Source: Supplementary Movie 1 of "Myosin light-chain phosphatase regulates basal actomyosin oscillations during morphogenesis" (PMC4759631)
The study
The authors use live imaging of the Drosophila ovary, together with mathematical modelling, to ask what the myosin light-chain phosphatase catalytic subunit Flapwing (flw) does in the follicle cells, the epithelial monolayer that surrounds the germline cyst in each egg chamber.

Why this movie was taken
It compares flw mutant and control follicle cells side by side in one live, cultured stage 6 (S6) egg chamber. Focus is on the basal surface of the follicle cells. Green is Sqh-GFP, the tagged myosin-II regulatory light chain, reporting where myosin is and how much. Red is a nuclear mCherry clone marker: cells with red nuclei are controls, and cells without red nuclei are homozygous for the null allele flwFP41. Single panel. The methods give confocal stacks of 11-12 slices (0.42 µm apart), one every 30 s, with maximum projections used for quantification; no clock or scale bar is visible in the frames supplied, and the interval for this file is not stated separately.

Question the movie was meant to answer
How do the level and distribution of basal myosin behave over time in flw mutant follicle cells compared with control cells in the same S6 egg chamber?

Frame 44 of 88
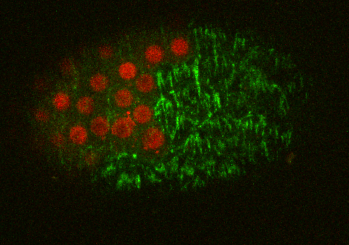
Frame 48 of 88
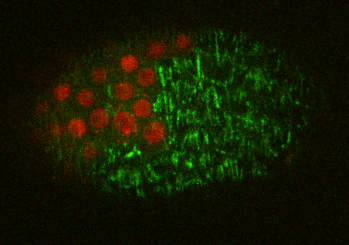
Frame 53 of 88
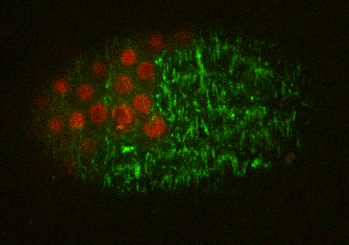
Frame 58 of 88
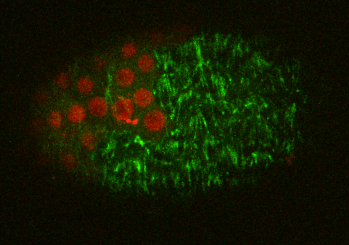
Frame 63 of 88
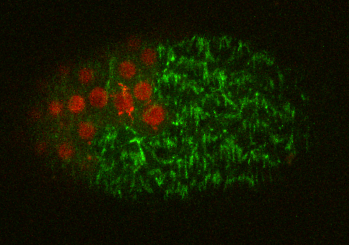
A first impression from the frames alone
One mutant array gathers slowly, disperses quickly and regathers without Flw. Frames: an oblique bar is compact at 48, open by 50, compact again at 53-55, beaded and open at 57-58, and a knot again at 59-62. The earlier notes put the first loss within one frame, while regathering took several. Established: Flw is the catalytic subunit that reverses Sqh phosphorylation. Inference: fast dispersal in null cells implies another off-route, such as other phosphatase activity, falling kinase input, actin severing or mechanical rupture of the bundle. This may be an early local oscillation, but it is one site with changing geometry.

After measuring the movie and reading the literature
One mutant myosin patch briefly vanishes and reforms
In fly follicle cells lacking the myosin phosphatase Flapwing, one bright myosin patch really faded between two frames and came back, but of 48 measured myosin pulses in the mutant tissue 19 fell faster than they rose and 19 did the reverse, and the irregular pulsing itself is the paper's own published result.

The tests that could show how myosin leaves this patch cannot be run here: there are no z-slices, no actin or membrane channel, no phospho-myosin readout and no faster imaging. What can be tested is whether the patch fades, and whether mutant myosin falls faster than it rises.

Follicle cells without Flapwing (Flw) keep too much active myosin on their basal side. The first reader saw one bright bar at the inner corner of the clone gather slowly, scatter fast and gather again, and argued for an off-route other than Flw.

One of the two losses is real. Between frames 48 and 49 the brightest pixels fall from 204 to 114 while neighbouring mutant areas do not dim and sharpness barely changes. A larger window loses signal too, so the bar is not merely spreading. It recovers by frame 53, with nearly half of the climb in one frame. The other, at 57-58, is a change of shape with the signal kept.

The asymmetry does not hold beyond this event. At the site, 4 of 7 pulses fall faster than they rise, but the negative skew depends on the 48-49 step alone and its interval includes zero. In non-overlapping windows over the mutant area, 48 pulses split into 19 falling faster, 19 rising faster and 10 equal. Two results lean the other way: other near-border windows favour fast falls (7 against 3 of 14), and bright-pixel steps in S10 controls lean to falls. The area-wide test would also miss a cycle confined to one spot, so it limits the claim to this one place and does not disprove it there.

The corner is unusually active: step SD 0.152 against 0.105 at other border areas, with large rises as common as large falls. I read it as one irregularly pulsing cell or cell edge; that it is one cell is inference, and the cause is untested.

The biology is mostly in the source paper. It uses this movie to report irregular S6 flw oscillations (Fig. 3) and calls Flw modulatory, not essential. Its model keeps active myosin constant and lets bundles come apart under tension, so no second phosphatase is required. Its simulated mutant myosin appears to rise faster than it decays. Elsewhere, recruited myosin phosphatase shuts off the stage 9-10 oscillation, and early basal pulses occur in fat2 mutants.

What is left as new is one abrupt local fall, the largest among very many overlapping windows, in one movie. Bundle collapse, dephosphorylation and local depth change all remain possible for it.

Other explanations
(1) A true slow-gather, fast-disperse cycle at this site, needing a Flw-independent off-route: 5%. For: 48-49; 4 of 7 site pulses with shorter falls; negative point skew at the site. Against: 57-58 is no loss, the site skew depends on one step, and 19 versus 19 of 48 pulses in the mutant area. The area-wide test cannot exclude a cycle confined to one place: a strong sawtooth in 1 of 43 windows moves the mean skew only to -0.04.
(2) The basal surface moving locally out of the projected stack: 14%. For: signal is lost, and no z-slices are supplied. Against: neighbours do not dim and sharpness is steady.
(3) Tension-driven bundle rupture as a distinct event: 5%. It is the off-step in the paper's model, but no actin or recoil is visible here.
(4) Drift, bleaching, saturation or decoding: 1%.

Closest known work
PMC4759631 (source, opened) is nearest: irregular recurrence of basal myosin in S6 flw-null cells, with tension-driven bundle disassembly as the off-step. It does not compare rise and fall times. Left as new: only one abrupt fall at one site.
PMC5865161 (opened, passages): stage 9-10 basal oscillation, MBS and Flw recruited about 1 min after myosin to shut it off. Later stage; no flw-null test in the passages read.
PMC5720821 (opened, passages): premature basal myosin pulses in non-rotating fat2 mutants at stage 7, absent in rotating controls. Different gene; here the tissue rotates.
PMC6171965 (opened, passages): actin asters form and dissipate in Xenopus; in the model, filament turnover or motor attachment can dissolve them. Not follicle cells.
PMC5399299 (not opened; abstract): adhesion control of basal oscillation.
PMC4137059 was not available.

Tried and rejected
Rejected: global focus loss at 49; pure spreading at 48-49; regular oscillation at the site; general clone-edge hyperactivity (x>165 near-border SD 0.105); fast-fall bias in the mutant area. A first tracking window lagged the cells and was replaced.
Results against my reading: 4 of 7 site pulses fall faster; other near-border mutant windows lean to fast falls, 7 against 3 of 14 pulses, window-mean skew -0.18±0.09, though pooled skew is -0.04; top-pixel steps lean to falls in S10 controls; my first power test put a sawtooth in every window and overstated sensitivity, corrected in a check (-0.17 with 5 of 43 windows, -0.36 with 10).
Not possible here: 2-5 s imaging, z-slices, actin or membrane channel, Rok inhibition.

